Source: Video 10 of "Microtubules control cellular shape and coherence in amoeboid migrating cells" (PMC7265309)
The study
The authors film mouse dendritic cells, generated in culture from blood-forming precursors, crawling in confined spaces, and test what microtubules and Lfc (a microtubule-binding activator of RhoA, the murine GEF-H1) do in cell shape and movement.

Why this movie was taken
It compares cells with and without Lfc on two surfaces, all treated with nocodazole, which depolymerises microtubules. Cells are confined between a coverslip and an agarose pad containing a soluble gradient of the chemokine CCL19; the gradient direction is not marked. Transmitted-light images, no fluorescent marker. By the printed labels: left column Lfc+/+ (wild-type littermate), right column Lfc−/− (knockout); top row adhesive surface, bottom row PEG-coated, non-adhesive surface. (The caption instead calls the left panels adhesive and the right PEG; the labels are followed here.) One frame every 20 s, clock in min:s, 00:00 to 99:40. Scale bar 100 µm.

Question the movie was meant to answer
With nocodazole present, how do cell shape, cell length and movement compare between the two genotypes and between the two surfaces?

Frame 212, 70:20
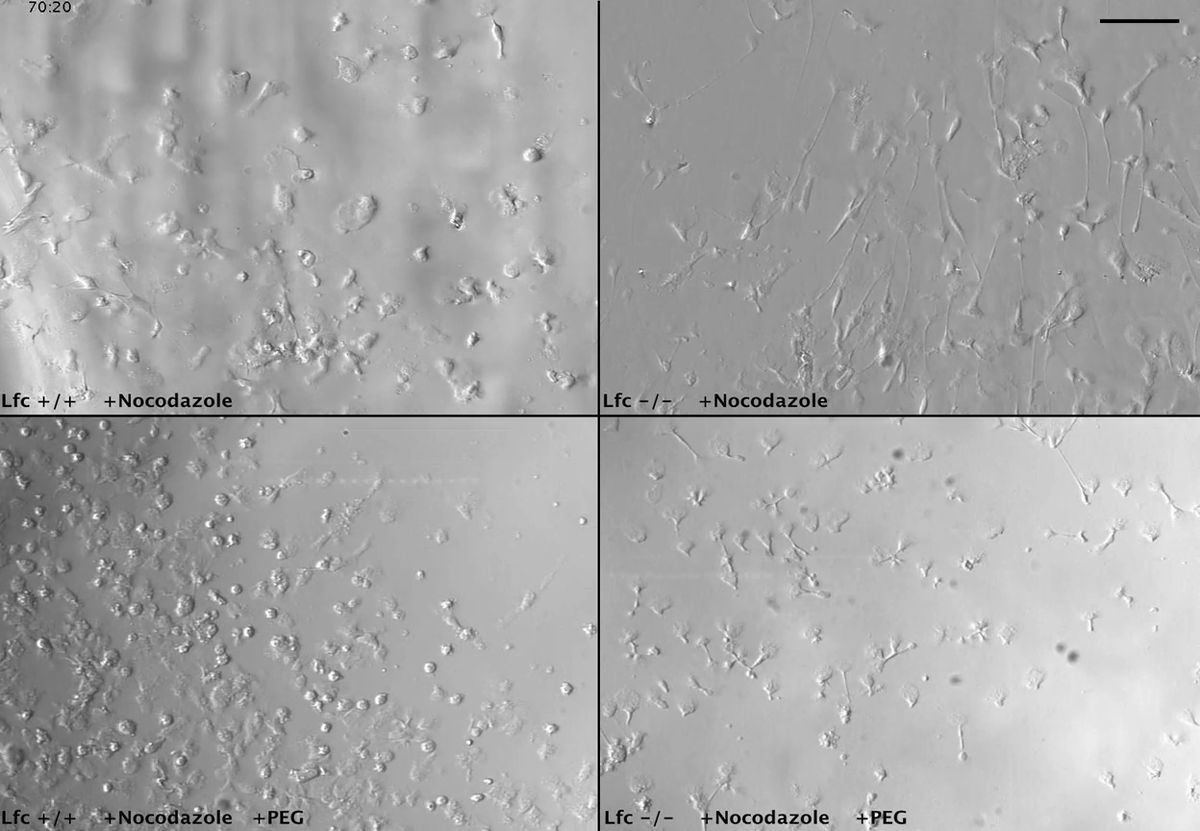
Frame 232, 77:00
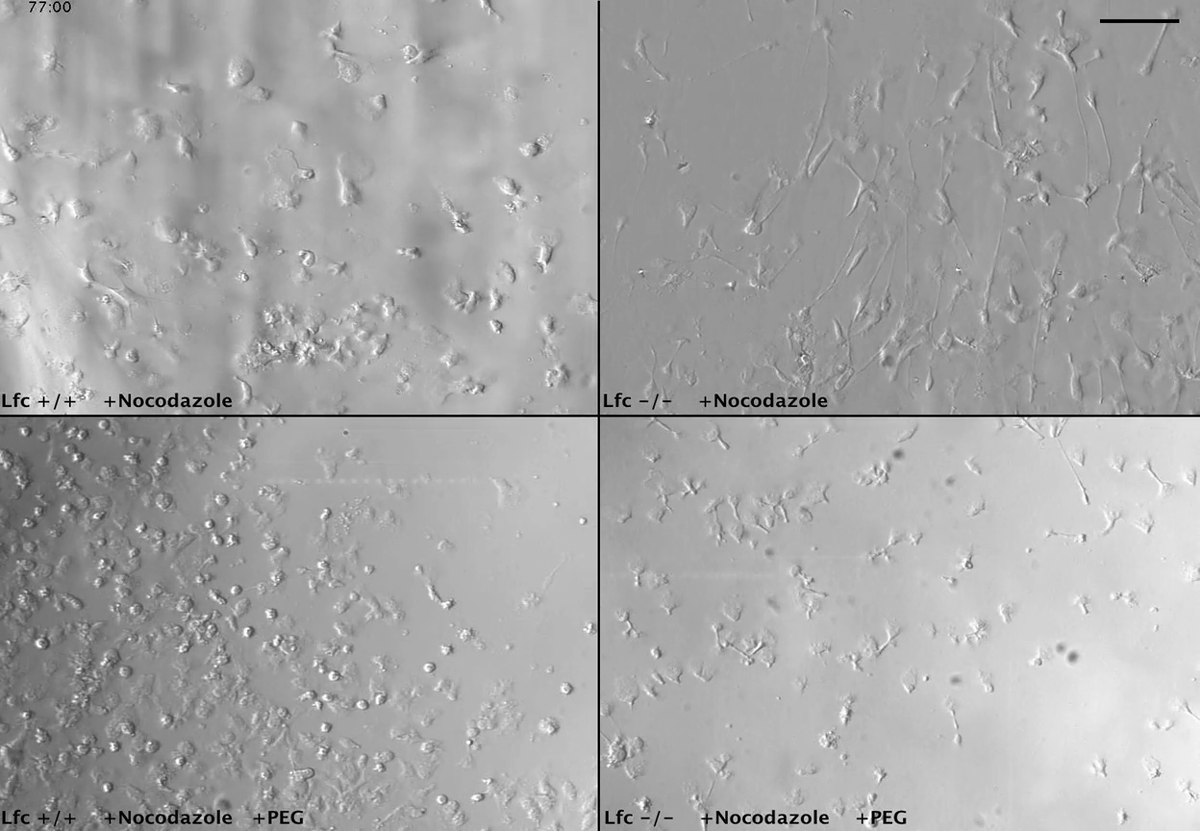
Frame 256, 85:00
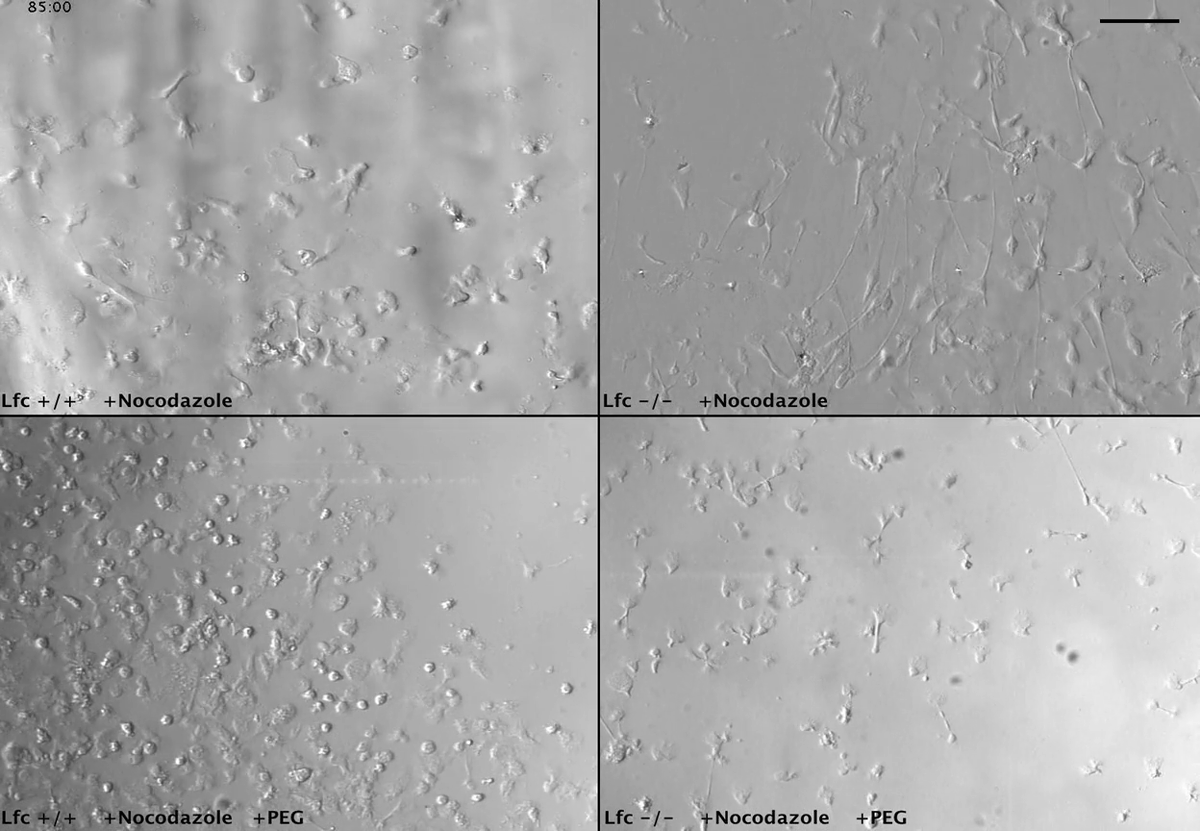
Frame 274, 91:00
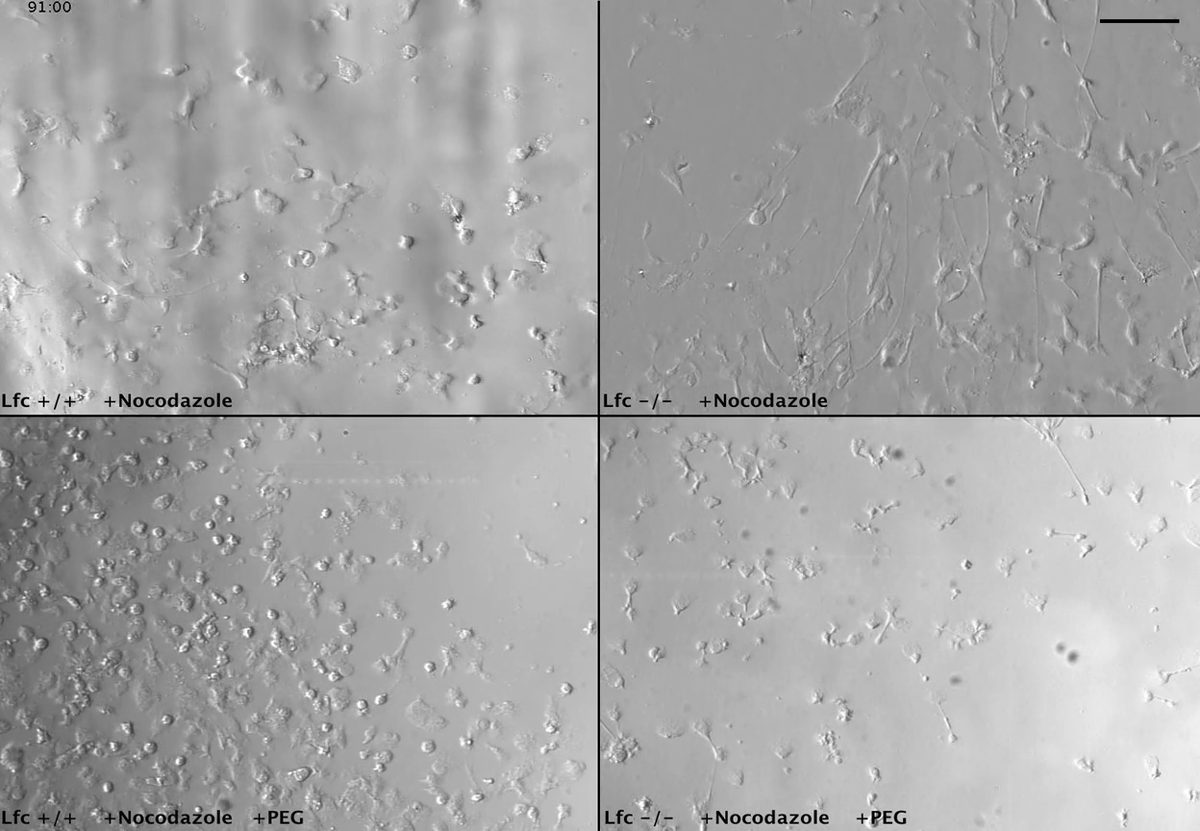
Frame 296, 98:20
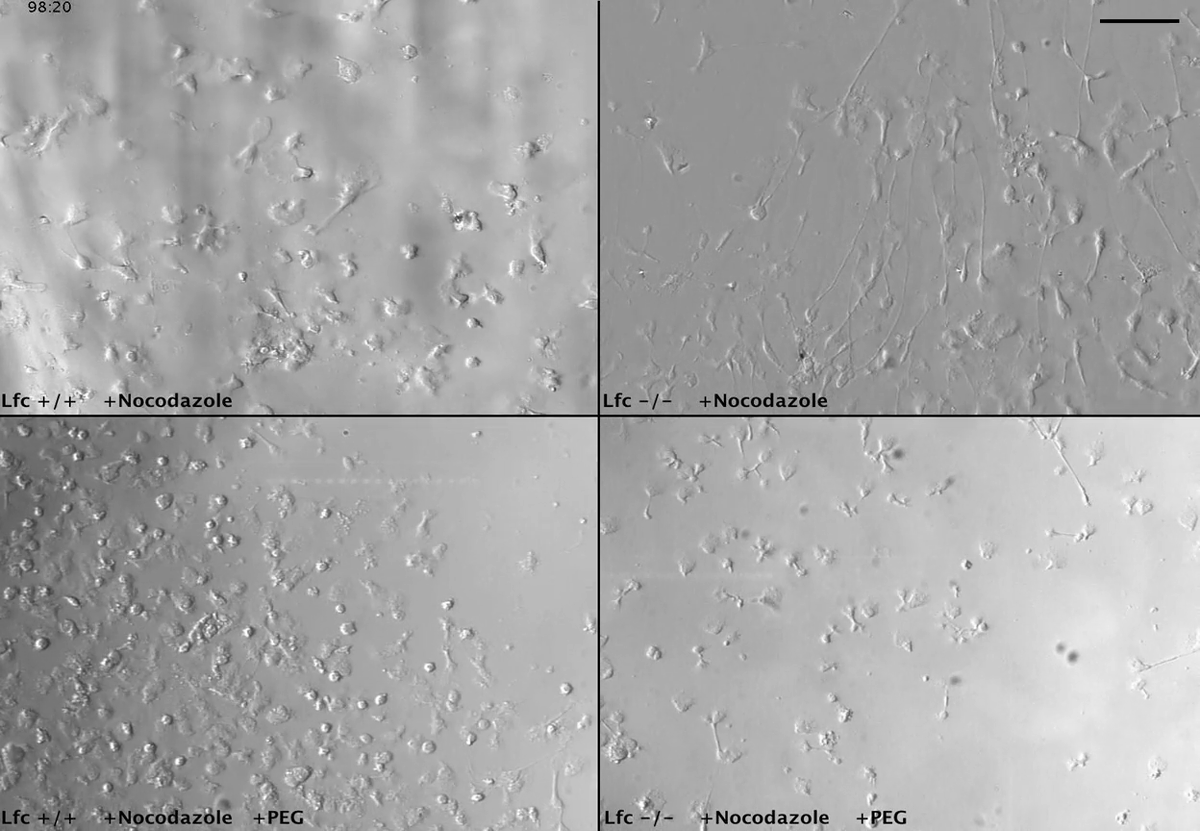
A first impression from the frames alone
The immobile rear is often a rounded bulb, so a trapped cell body rather than an adhesive tail may be the anchor. This cell has a distinct round knob at its stationary base and a faint branched front. The long PEG stalk also ends in a thickening, and on adhesive substrate the notes record a thick lower end that stays put while a thin process advances. A thick body pinned under agarose would explain why stalks persist even without adhesion. In other work, confined dendritic cells usually carry the nucleus toward the front, with the centrosome behind it. Without microtubules and without the Lfc contraction boost, nuclei may be left behind. The bulb is visible; that it contains the nucleus is inference.

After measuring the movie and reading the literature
Rear knobs stall long, then can slide
In microtubule-depleted Lfc-knockout dendritic cells a few cells have a round rear knob that stays put longer than the thin tails followed, but two of the four knobs later slid forward intact, and nothing in the movie shows what is in the knob or what holds it.

First, what cannot be tested: the movie has no marker for nucleus, adhesion or height, so neither 'cell body' nor 'trapped' can be shown from it.

The reader's cell, an Lfc-/- cell on PEG, does have a round rear knob, about 11 µm wide on a 5 µm stalk. But it is not immobile in the quoted frames. After a stall of 28 min or more it ran 41 µm, slowed, and ran another 28 µm, 83 µm net from frame 197 to 300, with no change in projected area. While parked it changed outline and grew a tail.

Such knobs are few: 3 cells among 19 hand-picked PEG rear entries, plus one followed on the adhesive surface. They do, however, hold longer. By patch correlation the four knob cells stayed 13 (ended by a collision), 40, 45 and at least 63 min; six thin ends stayed 9-20 min, and one of these about 33 min by eye. Over 5 min, 5 of 5 PEG knob entries stayed within 3 µm, against 4 of 13 others. This favours the reader, and overturned my first impression. The sample is small and not blind, the longest-held cell began in a clump, and swelling could follow stalling rather than cause it.

Against a trap, 2 of the 4 knobs later slid on intact, and thin ends can stall too. In the paper, a control cell has a similar terminal knob with the DAPI nucleus in front, and nuclei of untreated Lfc-/- cells lie at the neck or mid-stalk in Figs 5e and S5g, though some lie near the rear in Fig S4e. In Video 8, one untreated Lfc-/- cell carries a nucleus-like oval in a wide rear, but the oval advances before the thin tail lets go. Lfc-/- cells pass constrictions as fast as wild type, with a few ruptures at the narrowest. None of these combines knockout and nocodazole under agarose.

I favour a weakly contracting rear lobe that releases intermittently (about 50%), with the pinned body as a live rival (about 20%). What holds the rear on PEG is untested.

Fig 7c already draws the dumbbell on the adhesive surface and Fig 7f includes long PEG outliers, but the text calls PEG elongation largely absent and does not discuss knobs. Rear-retraction failure with low RhoA is known in dendritic cells; nuclei left behind without myosin II are known in T cells. What remains new is the dwell and sliding of four rear knobs.

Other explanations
1) Cell body, perhaps with the nucleus, pinned by agarose: about 20% as the anchor; knob merely contains the nucleus, about 40%. For: longer dwell of 4 knob cells than of 6 thin ends; 11 µm size; nucleus-like oval in the wide rear of 1 Lfc-/- cell in Video 8; some Lfc-/- nuclei near the rear in Fig S4e; a few Lfc-/- cells rupture at 2 and 3 µm constrictions (Fig S5j). Against: 2 of 4 knobs slid with no visible (and, in the one measured, no area) shrinkage; thin ends also stall 9-20 min or more; the Video 8 oval moves on before the tail; passage times through 2-5 µm constrictions equal wild type (Fig 6k and text). The last two tests lack nocodazole. 
2) Residual adhesion or PEG defects: about 40% as a contributor. For: fixed sites, sudden release. Against: no marker; does not explain why thick ends stall longer. 
3) Reverse causation: the rear swells because it is stalled, about 25%. The order was not resolved. 
4) Rear lobe as a second weak front: about 15% (frilled margin; forked rears). 
5) Contact, clumps or debris: about 10% for the named cell, higher for PEG13, ADH8 and PEG6. 
6) Drift or focus artefact: unlikely. Percentages overlap because these can combine.

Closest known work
Nearest opened: PMC7265309 (source): same cells and dumbbell shape, read as failed adhesion resolution. Left as new: only the dwell of a few rear knobs and their stick-slip sliding. 
PMC12456409 (opened): galectin-9 loss lowers RhoA activity in dendritic cells, slows the rear and puts it FARTHER from the nucleus; differs by human cells, collagen, no nocodazole. 
PMC3777879 (opened): myosin-IIA-null T cells get stuck in transendothelial crossing with the nucleus behind and long protrusions ahead, not from uropod failure; closest to the reader's idea, but at a discrete barrier in another cell type. It cites the same model for dendritic cells in dense collagen (not opened). 
PMC6474329 (opened): myosin II needed by mature dendritic cells in high confinement; no rear bulb in the passages returned. 
PMC4848558 and PMC2808253: abstracts only.

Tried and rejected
My first claim that thin tails stall as long as knobs was wrong: the dwell test gave shorter dwell for all six thin ends than for 3 of 4 knob cells. Permanent immobility of the knob: rejected. Release by shrinkage: no area change in the one cell measured. Low-threshold width of 17.7 µm replaced by half-height 11 µm. The tracker lost some ends (PEG12, ADH6, ADH14); those are not used. DIC shading is not height. Patch correlation can break when a neighbour crosses, so dwell times are minima (PEG6: 19 min by correlation, about 33 by eye).

